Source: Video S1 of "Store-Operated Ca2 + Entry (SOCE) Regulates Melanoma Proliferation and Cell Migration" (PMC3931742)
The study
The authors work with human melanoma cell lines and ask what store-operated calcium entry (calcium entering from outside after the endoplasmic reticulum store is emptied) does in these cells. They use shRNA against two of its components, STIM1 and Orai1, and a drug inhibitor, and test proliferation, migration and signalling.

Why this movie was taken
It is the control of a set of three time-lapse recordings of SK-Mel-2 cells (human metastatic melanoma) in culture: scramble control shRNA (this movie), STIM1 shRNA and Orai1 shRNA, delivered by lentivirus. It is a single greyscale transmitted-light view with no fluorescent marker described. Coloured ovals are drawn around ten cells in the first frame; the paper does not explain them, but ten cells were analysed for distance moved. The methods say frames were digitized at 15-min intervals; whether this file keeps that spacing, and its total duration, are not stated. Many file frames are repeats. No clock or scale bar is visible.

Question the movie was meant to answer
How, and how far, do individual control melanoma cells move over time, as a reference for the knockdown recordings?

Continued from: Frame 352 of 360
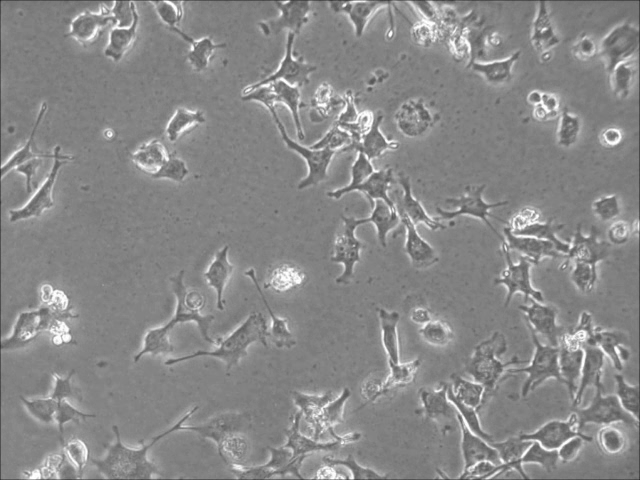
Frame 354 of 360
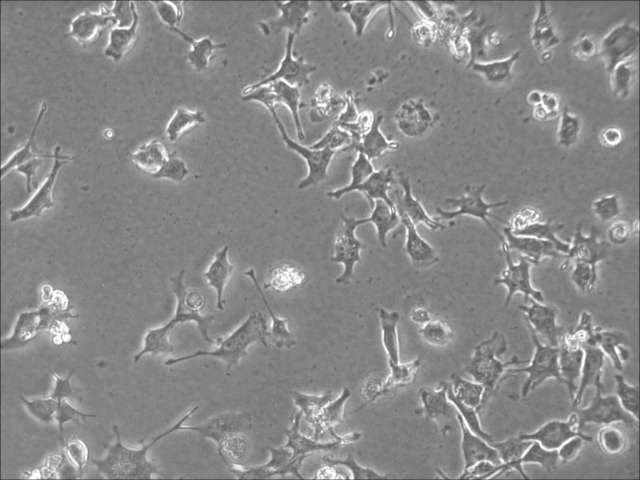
The melanoma cells show no visible change over this interval: every process, contact and dying body keeps its shape, including the thin tethers in the right-hand network and the bright lobed cluster among its cells. Even the blebbed cells, whose surfaces would normally be expected to alter within minutes if still active, are identical, so this is most likely a repeated frame and not a pause in the cells' motility.

The interval therefore adds no evidence on the open cases. The isolated granular ball left of the central group and the lobed cluster have not respread, but with probably no new time elapsed, that does not strengthen the apoptosis reading. Nor does the persistence of the long tethers show that their adhesions are stable.

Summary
Sparse SK-Mel-2 cells pushed out processes, gripped the surface or a neighbour, then pulled the processes back. In migrating cells generally, actin, integrin adhesions and myosin drive this cycle (PMC8158756); none was labelled here. Early on (frames 1-73), shape changed faster than position. Front-rear polarity appeared by frame 55 but soon faded, and a rounded lower-left cell produced two daughters that respread by frame 73. A top-edge cell stayed spherical longer, then pinched in two and its products flattened (frames 127-181).

From frame 91, contacts shaped the culture. Cells joined into arcs, chains and a network (frame 181), then lost long bridges by frame 199. Many tails shortened abruptly, probably because tip adhesions failed under tension. The links kept re-forming, so the groups were never fixed.

Death became prominent later: a lobed cell turned granular by frame 154 and ballooned by frame 190, and several cells blebbed by frames 352-354. Survivors still remodelled. The file shows 40 images, each held for nine frames. The image at frames 145-153 repeats frame 118 out of order, so the apparent reversal there is not cell behaviour.

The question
This movie answers it partly. Control cells moved in short, irregular steps with frequent reshaping. Between frames 1 and 181, the right-hand tracked cell shifted about one body length and the left-hand one about one and a half. The flat tracked cell moved about one cell diameter; the upper-left one moved a little over a body length by frame 289. For the upper-left and right-hand cells, the marked path was more than twice the net shift, though hand placement of the marks inflates this. Five marked cells in the upper half ended nearer the top edge, whereas the right-hand one moved away from it, so there was no single shared direction. Stage drift does not explain these shifts: successive images stay in register. Marks vanished between frames 100 and 352 as cells left view or were no longer marked, biasing paths. If the stated 15-min interval holds, the record lasts just under 10 h; the lower-left cell's three rounded images before splitting fit that spacing. Without a scale bar, speed in micrometres cannot be given, and the knockdown comparison needs the other movies measured the same way.

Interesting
1. Contacts may limit travel. Cells joined to neighbours shortened or stretched more than they advanced (frames 91, 181, 262). This could mean adhesive tethering. Confidence is moderate; comparing isolated and touching cells, cutting tethers by laser, or blocking N-cadherin would test it.

2. Rounding often did not mean division. One right-hand cell rounded at frames 55-73 and was flat again, undivided, by frame 91; another did so later (frames 226-262), while others died. It could reflect transient contraction or aborted mitosis. Confidence is moderate that such rounding is reversible, low on its cause; a histone marker with a myosin reporter would separate these.

3. Deaths seemed to accumulate late, often as blebbing followed by swollen spheres (frames 190-199, 334-354). Apoptosis passing into secondary necrosis fits. Confidence is fairly high for death, moderate for the route, and low for cause. Similar granular bodies appear in both knockdown recordings, so they are not peculiar to this control; crowding, medium depletion, light or lentiviral stress are possible. A caspase-3/7 reporter with propidium iodide, plus uninfected and unilluminated controls, would test this.

